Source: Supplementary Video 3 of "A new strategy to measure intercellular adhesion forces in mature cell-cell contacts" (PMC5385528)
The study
The authors use fluidic force microscopy (FluidFM, an AFM with a hollow cantilever that applies suction) to measure how strongly cultured cells hold to the substrate and to each other. They use human umbilical artery endothelial cells (HUAECs) carrying a control (Cherry) or an MSX1-encoding lentivirus, the latter as a model of endothelial-to-mesenchymal transition.

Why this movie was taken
It accompanies the force curves recorded while pulling on HUAECs. The file has no detailed caption; the frames appear to show a cell with close neighbours, but whether it is a control or an MSX1 cell is not stated. Single panel, transmitted light, no fluorescent marker. The dark bar entering from the top is the cantilever (36 µm wide, 8 µm opening). In the protocol it is lowered onto a chosen cell, held 3 s with 800 mbar suction, then retracted 95 µm at 2 or 10 µm/s, depending on the clone. No clock is printed; playback speed is unknown. Scale bar 50 µm.

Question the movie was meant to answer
How do a cell and its surroundings respond when the cell is pulled by the cantilever?

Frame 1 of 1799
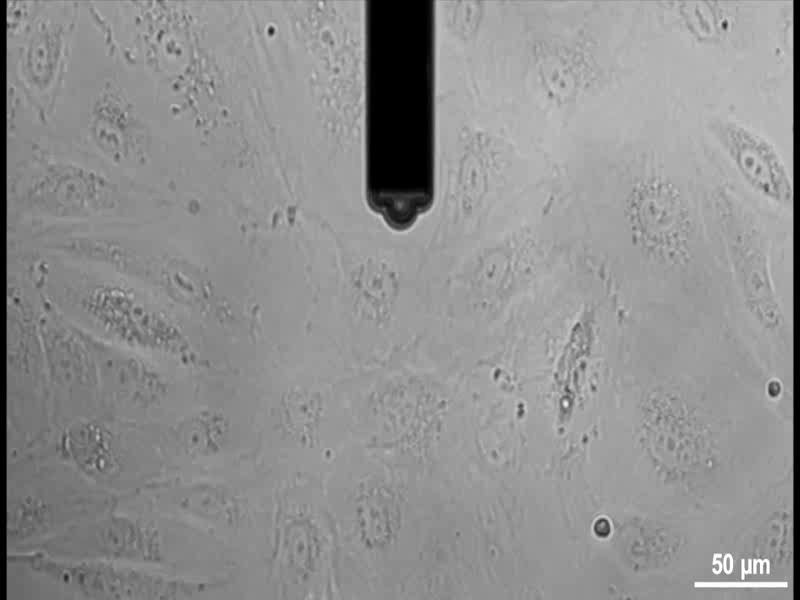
These human umbilical artery endothelial cells form a thin, nearly continuous sheet, and the experiment will ask how firmly one of them is held by what lies beneath and beside it. In endothelium generally, integrins in focal adhesions grip the matrix below, while VE-cadherin junctions couple neighbours. Both connect to contractile actomyosin, so the sheet normally carries its own tension, and a pull on one cell can travel through junctions to others. Endothelial-to-mesenchymal transition, which MSX1 is used to model, typically weakens those junctions and changes matrix grip; this movie does not say which clone is present.

For now the layer looks unperturbed. Most cells are so flat that their borders nearly vanish in transmitted light, leaving oval nuclei with nucleoli, ringed by granules that are probably vesicles and other organelles. That flatness implies broad attachment to the substrate. Faint straight striations across the thin cytoplasm may be stress fibres or overlapping cell edges. A few narrower, higher-contrast cells are probably thicker and more contracted, so spreading is uneven.

The cantilever's end lies near a flat cell that is not enclosed evenly: it has close neighbours on several sides, but one flank borders a small, smooth patch without cell texture, probably a gap in the sheet, where it would have no junctions. No cell is visibly deformed or displaced. Contact and suction cannot be judged from this frame, making it the resting reference.

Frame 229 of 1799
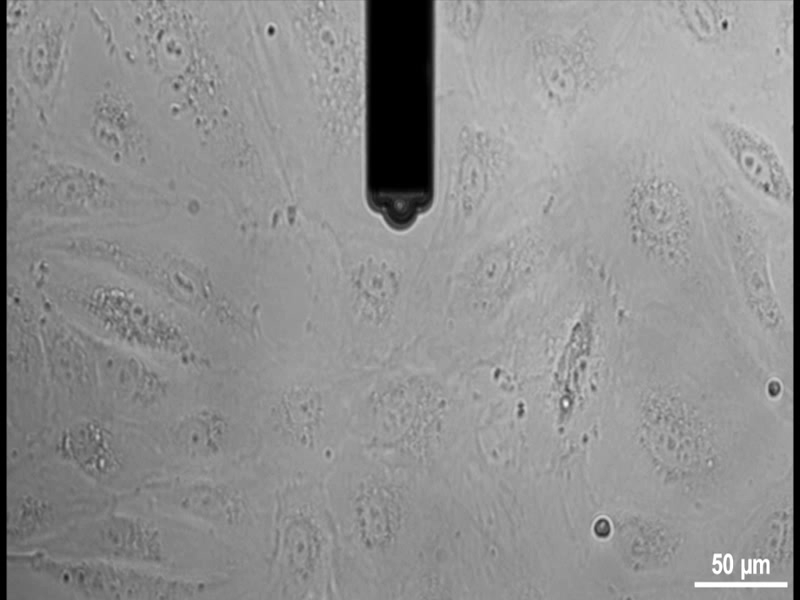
The sheet stays at rest: the cell just beyond the cantilever's end keeps its nucleus and ring of granules in place, and its neighbours neither shift nor change shape. The fine striations look clearer than in the first frame, but that comes from image compression and does not show that stress fibres have formed or tightened.

This stillness gives a stable baseline. No cell spreads, rounds up or crawls, so the layer's own contractile tension is probably balanced by its matrix and junctional anchorage. The interval is also probably short compared with endothelial migration, which in culture typically takes many minutes to become obvious. Nothing yet indicates a pull reaching any cell. The cantilever may still be above the layer, or any load may be too small to deform the cells visibly, so adhesion strength cannot yet be judged.

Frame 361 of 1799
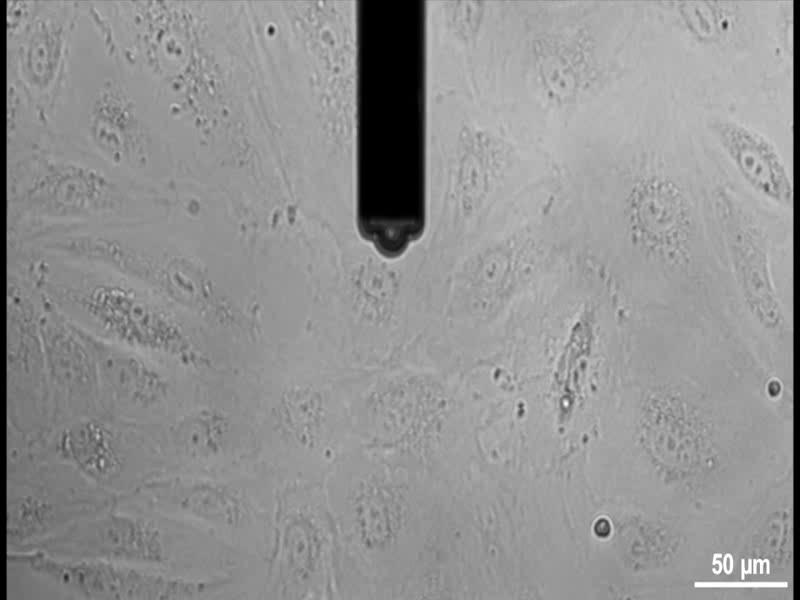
The sheet is still unloaded, but one cell now looks like the chosen target. The cantilever, still until late in this interval, then moves about 15 µm until its tip borders the granules around that cell's nucleus. The cell does not follow: its nucleus and granules stay put, and the thin cytoplasm the tip passes over is not visibly dragged or wrinkled. Neighbouring nuclei and striations also hold position. A probe pressed or sucked onto the membrane would be expected to shear the cell as it slid, so the tip is probably still above the layer, which also makes contact during the earlier rest unlikely.

The perinuclear region is usually the thickest part of a flat endothelial cell, and probably gives the 8 µm opening enough membrane and cortex to seal against. Neither the cell's matrix adhesions nor its junctions have visibly been tested yet.

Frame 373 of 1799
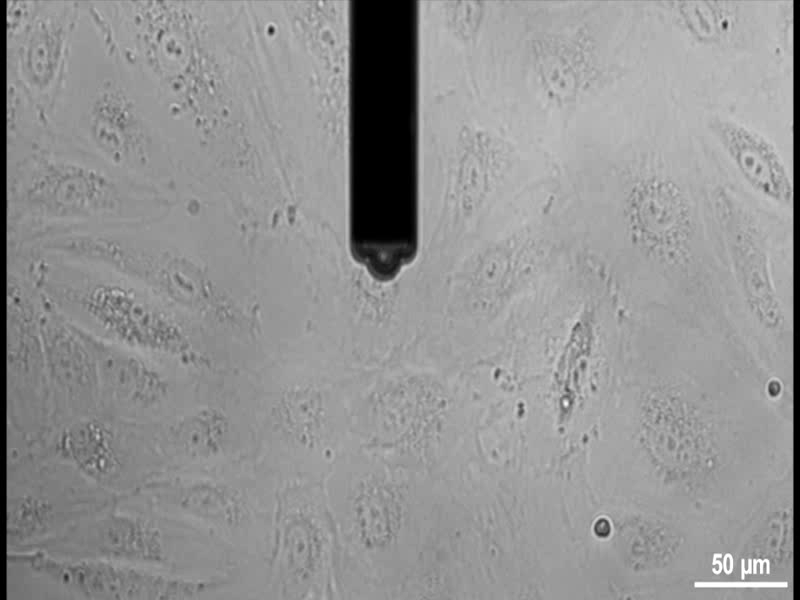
The target cell remains unloaded while the cantilever centres over its thickest part. The tip advances about 13 µm in small steps, drifting slightly sideways toward the cell's midline, until it covers the near side of the granule ring and roughly half the nucleus. The granules still visible beyond the tip keep their positions, and neither the surrounding cytoplasm nor the neighbours are dragged along. With so little shear, the tip is probably still gliding just above the membrane, although very light contact cannot be excluded.

This placement matters for the pull to come. In adherent cells, actin and intermediate filaments link the nucleus to the cortex and adhesions, so suction here would probably load much of the cell body rather than only a thin flap of its edge. Because the tip now hides part of the nucleus, any response will have to be read from the exposed granules, the cell's thin margins and its neighbours.

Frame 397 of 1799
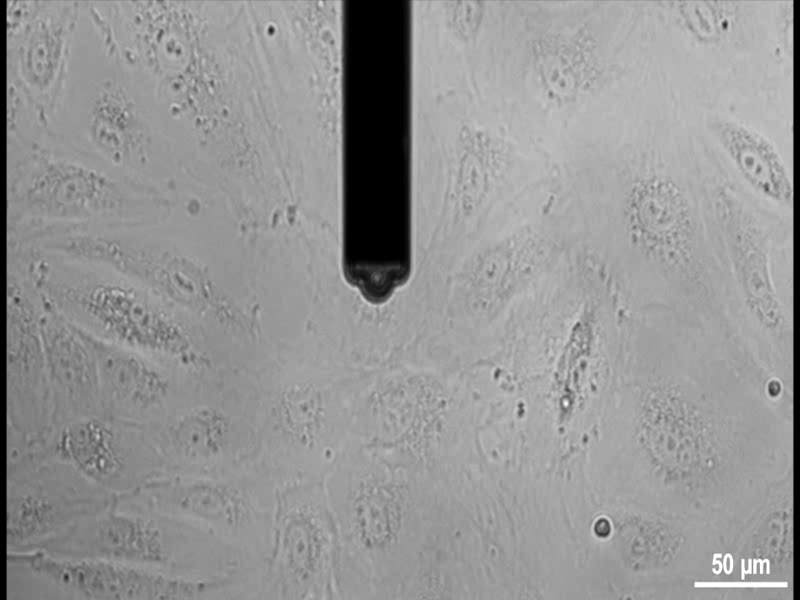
The target cell still shows no response to force, and it is now almost hidden beneath the probe. The cantilever advances about 12 µm and shifts about 4 µm sideways early in the interval, then stops, leaving only the far fringe of the perinuclear granules exposed. Those granules are covered rather than pushed ahead, and the surrounding cytoplasm and neighbouring nuclei hold their places, so the tip probably still slid above the membrane.

The pause suggests that the aperture is now aligned over the nuclear region. A central grip would probably spread the later pull across adhesions on all sides of the cell, rather than peeling it from one edge. Lowering the probe or starting suction could happen without visible sideways motion, so the stillness cannot rule out gentle contact. However, the exposed margin shows no inward drawing of cytoplasm, and neither matrix adhesions nor junctions have visibly yielded.

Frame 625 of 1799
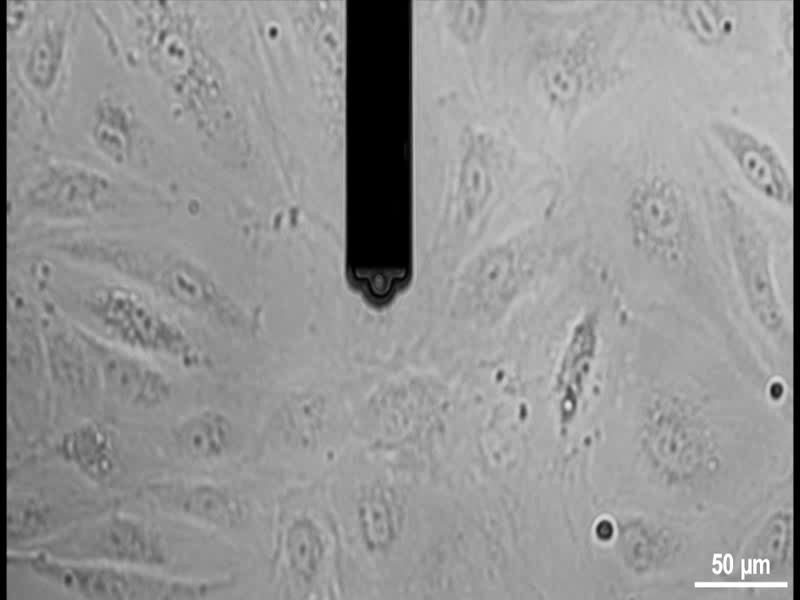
The sheet shows no response to force, and both the target cell and its neighbours hold their arrangement. Early in the interval the focus jumps from the cells up to the tip: nuclear outlines and cell margins look bolder and the granules softer, so this does not mean that cells contracted or that junctions tightened. The target's last exposed granules fade at the same moment, which is better explained by defocus than by cytoplasm being drawn into the aperture. The whole field moves about 3 µm together at the jump and then slides most of the way back, so no cell is being dragged.

That the tip and cells cannot be sharp together places the tip well above the layer, and supports the earlier view that it glided over without contact. From about frame 450 the gap probably begins to close: cell detail recovers slowly and steadily while the tip stays crisp, as expected if probe and sheet are being brought together at constant speed. No drawing-in, lifting or retraction accompanies this. The cell's matrix anchorage and its junctions therefore remain intact as far as can be seen, and are probably still untested.

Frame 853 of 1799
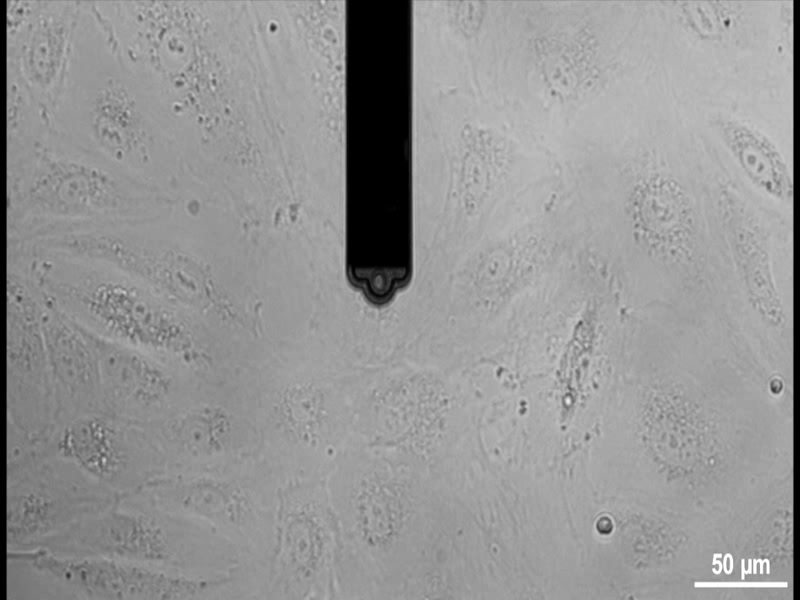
The target cell is still not visibly pulled, but the probe has probably been lowered close to it. Across the sheet, perinuclear granules and fine cytoplasmic texture sharpen slowly and steadily while the aperture stays crisp, so cells and tip now lie near one focal plane. A descending probe followed by the focus would explain this. Contact remains unproven.

The target's fringe of granules reappears just beyond the tip, supporting the earlier reading that it had only been defocused, not drawn into the aperture. Softer nuclear outlines and fainter margins elsewhere are also due to focus and do not indicate thinning or junction loss. Distant cells and debris share a drift of about 2 µm, unlike a pull, which should displace the target most and fade with distance.

With no local indentation, puckering or retraction visible, matrix adhesions and junctions probably carry only the sheet's resting tension, although gentle contact could deform the hidden cortex unseen.

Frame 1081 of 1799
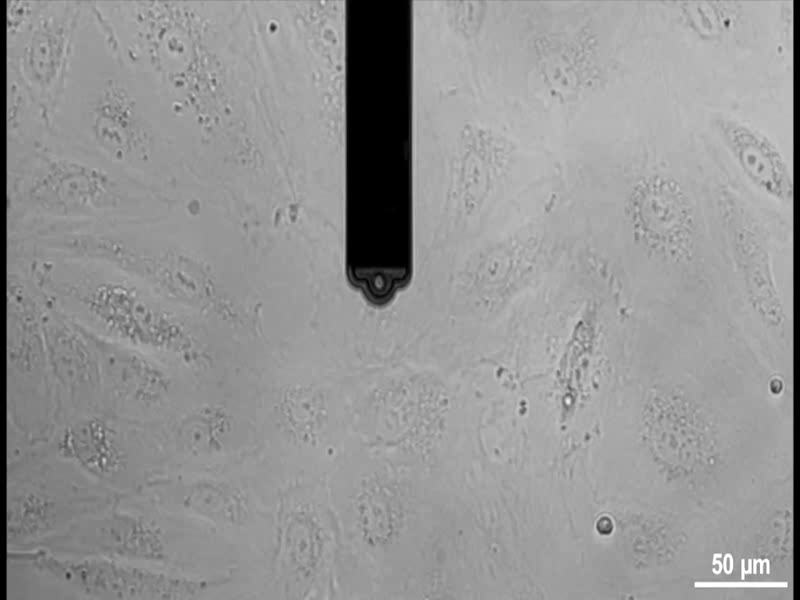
The target cell has probably now met the probe and is being held without a pull. The steady convergence of tip and sheet continues for a short while, then stops at about frame 885, and for the remaining 200 or so frames both stay in the same relation, with the tip and the cells' granules sharp together. This fits a force-controlled approach that ends on contact, followed by a hold. The movie does not show when suction starts, and the view through the aperture does not change during the hold.

The cell's response to this load is too small to see. The granules just beyond the tip are neither drawn toward the aperture nor spread outward, and the nearest nuclei, thin margins and slender contracted cell keep their shapes and spacing. Slight softening of granules across the whole field at the end comes from focus or compression and does not indicate cytoplasmic flow.

Gentle contact or suction could draw a small patch of membrane and cortex toward the opening, hidden beneath the probe, without loading the cell's edges. A substantial upward pull would be expected to lift the target's margin and, if junctions held, tug on adjoining cells. Neither is visible, so matrix adhesions and junctions have probably not yet been put under a large load.

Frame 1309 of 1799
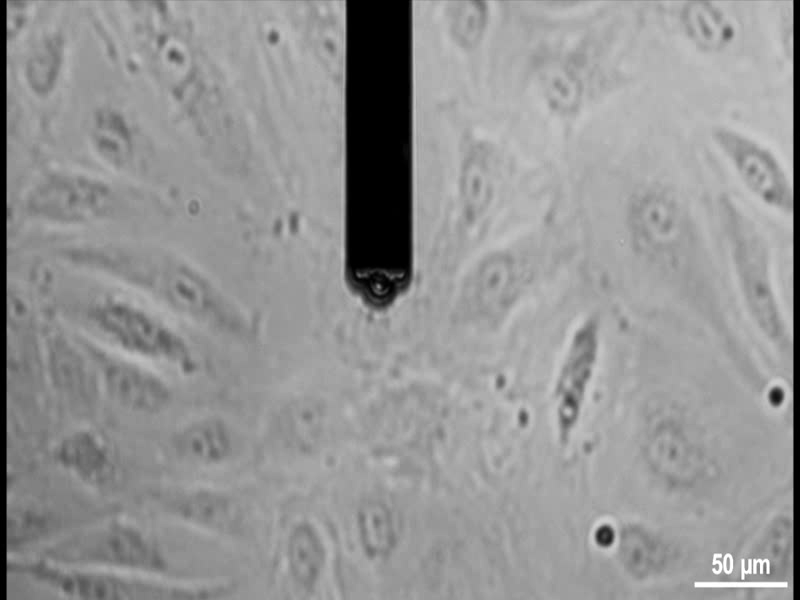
The target cell is now probably gripped by the probe and peeled from its substrate, from its centre outward. From about frame 1085 the sheet leaves focus steadily while the tip stays crisp, as expected once retraction begins. Soon afterwards the even view through the aperture darkens around a bright point, probably because membrane and cytoplasm are held there.

A curved, beaded band then emerges from around the tip and travels through the target's cytoplasm, from about 14 µm from the aperture near frame 1170 to about 27 µm by 1260, roughly 0.2 µm per frame, before breaking up close to the border with the next cell. Defocus alters the whole field at once and would not make a moving front. The band is probably the line where cortex and membrane lift off the matrix: a central pull concentrates load at the edge of the lifted region, so integrin attachments could give way there in turn while those farther out still hold. Cytoplasm tenting upward and shifting its granules without full release could look similar.

No gap opens and no edge snaps back, so the cell's outer anchorage and its junctions have not visibly failed. Neighbouring nuclei keep their arrangement. The 4–6 µm shift common to distant cells and debris accompanies the vertical movement, so it does not show cells being dragged.

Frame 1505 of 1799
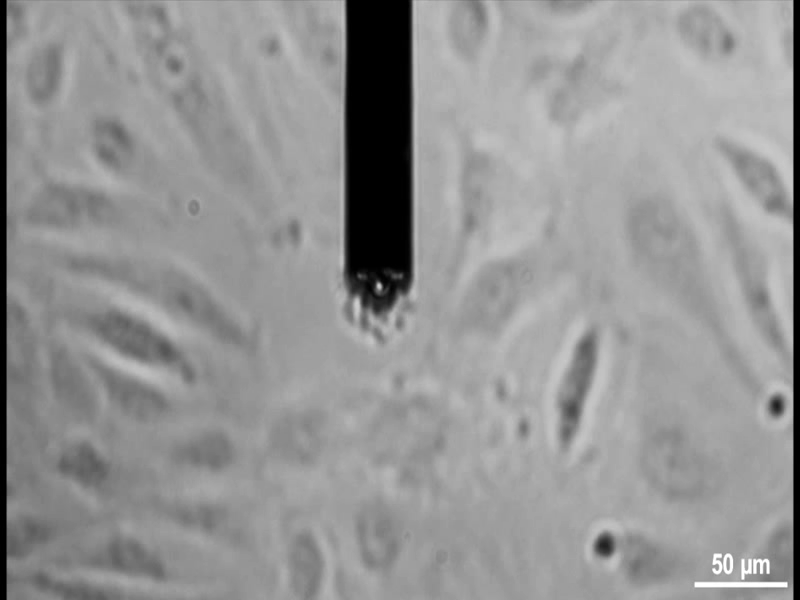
The target cell now tears free at its outer attachments, in abrupt steps. A dark mass first gathers at the tip as more of the cell is drawn up. From about frame 1390 a strand roughly 20 µm long runs from it toward a small lump on the border with the next cell, while a thinner process trails to another flank. The coarse cytoplasm around them still belongs to the target.

Near frame 1450, within about six frames, the strand disappears and the coarse texture beyond the tip is suddenly replaced by a smooth surface, while the cell's edge springs in to a ragged fringe around the tip. A focus change this gradual cannot explain so sharp a loss, so the cell's outer part has probably let go. One process on the other side holds until about frame 1500, then snaps back within a few frames. Such jumps fit elastic recoil of stretched cortex and membrane as the last attachments fail. If the steady retraction spans the protocol's 95 µm, they come after roughly 70 and 80 µm of lift, so the cell stretched far before release.

Neighbouring cells keep their arrangement apart from the roughly 5 µm shift shared by the whole field, so they were held where they lay. The strand's direction and the lump suggest an anchor at the cell border, but whether it was junction or matrix is unclear, and fine tethers could be hidden by blur.

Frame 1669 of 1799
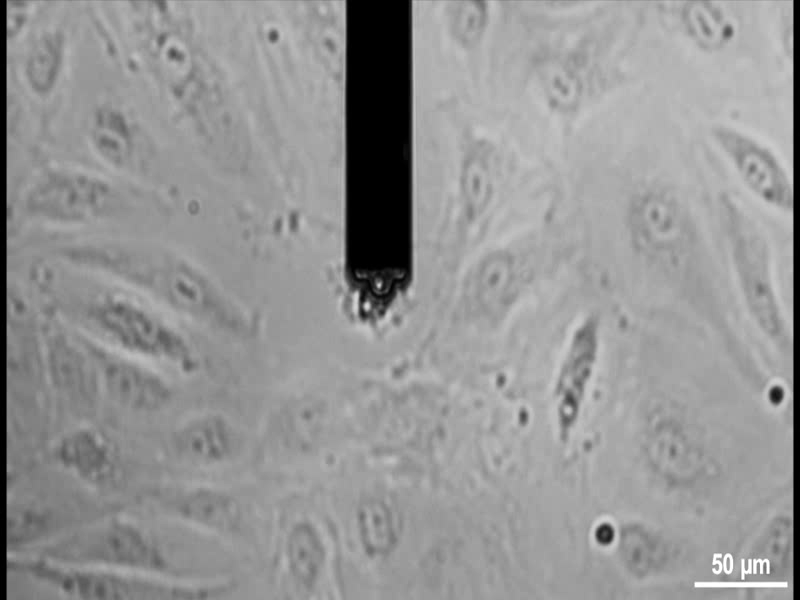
The detached target cell stays on the probe, and its neighbours hold their ground without it. While the probe continues to rise, then pauses from about frame 1575, the ragged fringe at the tip slowly draws in by roughly 4 µm. This slow compaction, after the abrupt recoil of the last attachments, probably reflects cortical actomyosin contracting a cell that has lost its anchorage, perhaps helped by continued suction.

From about frame 1642 the sheet returns rapidly toward focus while the tip remains sharp, so the probe is probably brought back down toward the layer. Nearby cells again show nuclei and nucleoli in their former arrangement, with no obvious tear or collapse. Where the target lay, the surface is smooth and lacks a visible nucleus or granules, fitting bare substrate, though a very thin remnant could be missed.

The cell just beyond this space looks coarse, but no more than it did at a similar focus before the pull. What is new is a crinkled lump and ridge along its near border, where the strand had pointed. It may be lasting damage from the pull, or membrane left by the target. Either way, visible alteration is confined to the immediate surroundings.

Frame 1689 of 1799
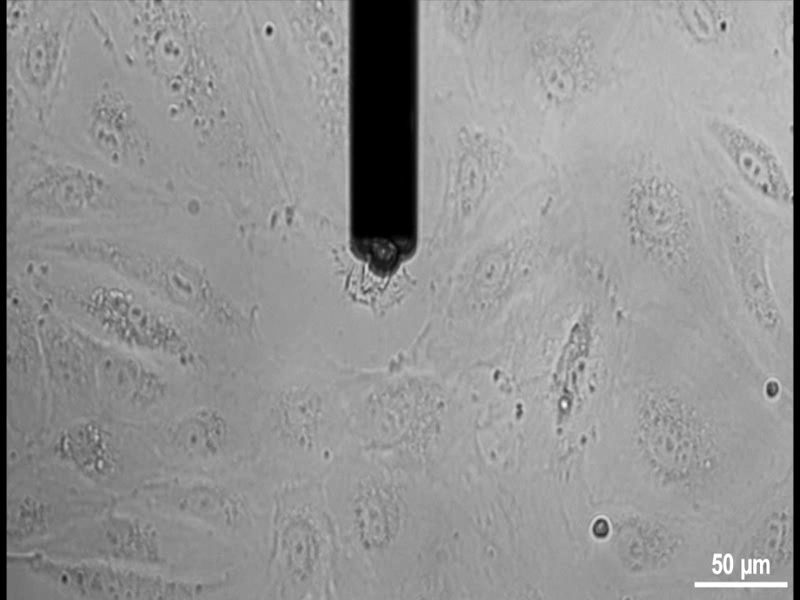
The target cell stays bound to the probe and is now clearly free of the sheet. After the focus drops fully to the cell layer, the probe moves roughly 13 µm away from where it took hold, and the cell's ragged fringe goes with it while the neighbours stay still, so no strong tether seems to remain.

The refocus resolves that fringe as a splay of thin spikes, probably retraction fibres and folded membrane, around a rounded, textured mass about 15 µm across at the aperture. The empty tip showed only a small bright dot at this focus, so the mass is probably the gathered cell body. Since the spikes sharpen along with the sheet, the fringe probably hangs close to its level.

The vacated area is smooth, supporting removal of most of the cell, although thin matrix-bound remnants could be missed. It now merges with the smooth patch that already lay beside the target, as expected if both are bare. Just beyond it, the neighbour has a normal-looking nucleus and granule ring. Its near border remains ridged, with small fragments that may be torn overlapping membrane or junctional remnants. Failure thus stayed largely local to the target's own attachments.

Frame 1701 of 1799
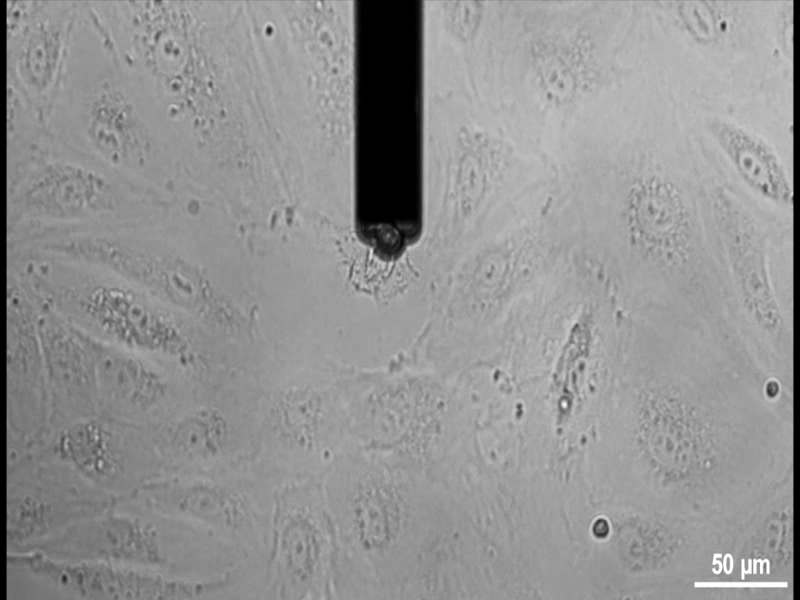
The target cell keeps its grip on the probe as it is carried further away, so the suction seal and the cell's own cortex are outlasting the attachments it has lost. The tip retreats about 8 µm and shifts about 3 µm sideways, mostly in the middle of the interval. The spiky fringe follows with its splay largely intact, trailing by perhaps 2 µm at most. That small lag could be fluid drag on soft membrane; a still-anchored tether would be expected to draw the fringe out toward the sheet, and none is seen.

The rounded mass at the tip stays rigidly in place and moves with the probe. The bright spot at its centre may be the opening itself, but the textured outline around it is wider than the 8 µm aperture and was absent on the empty tip, so it is probably cell body drawn against the opening.

Neighbouring nuclei, granules and the ridged border do not move, confirming mechanical separation. No cell visibly spreads into the gap, as expected because closure by migration usually takes far longer.

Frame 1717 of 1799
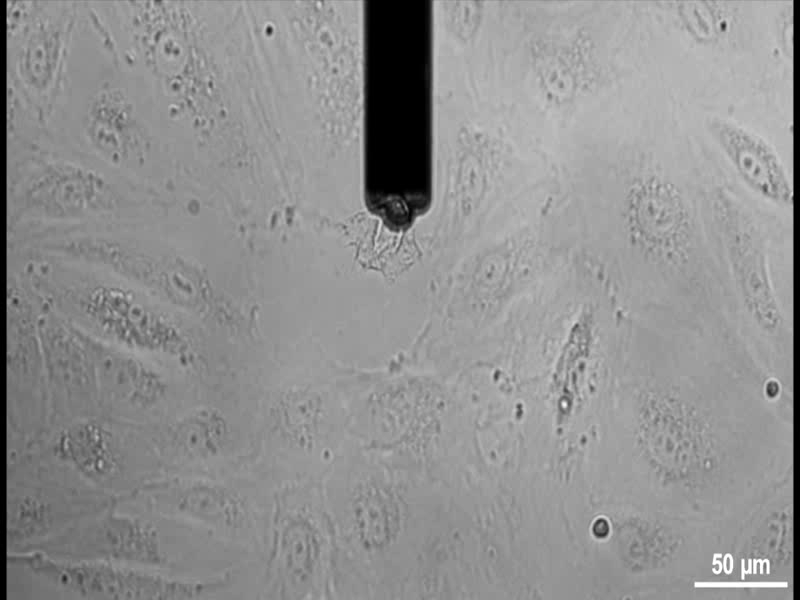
The detached cell is still held firmly by the probe as a soft, extended body, with no sign that the sheet is pulling back on it. The tip retreats steadily by about 16 µm, shifting roughly 5 µm sideways. The fringe follows but lengthens by a few micrometres, mostly at the start, then keeps pace. That fits fluid drag and passive stretch of loose cortex and membrane better than a growing load on an anchored tether.

As it is carried along, the fringe looks less like separate spikes and more like a thin, scalloped veil crossed by a few ribs. My earlier description of splayed retraction fibres was therefore probably incomplete: much of it may be the cell's flattened margin, lifted off as a folded sheet with actin-rich folds or fibres as ribs.

Small fragments beside the vacated area stay put as the fringe passes near them, so they are probably residue of broken attachments. The neighbours neither shift nor spread into the gap.

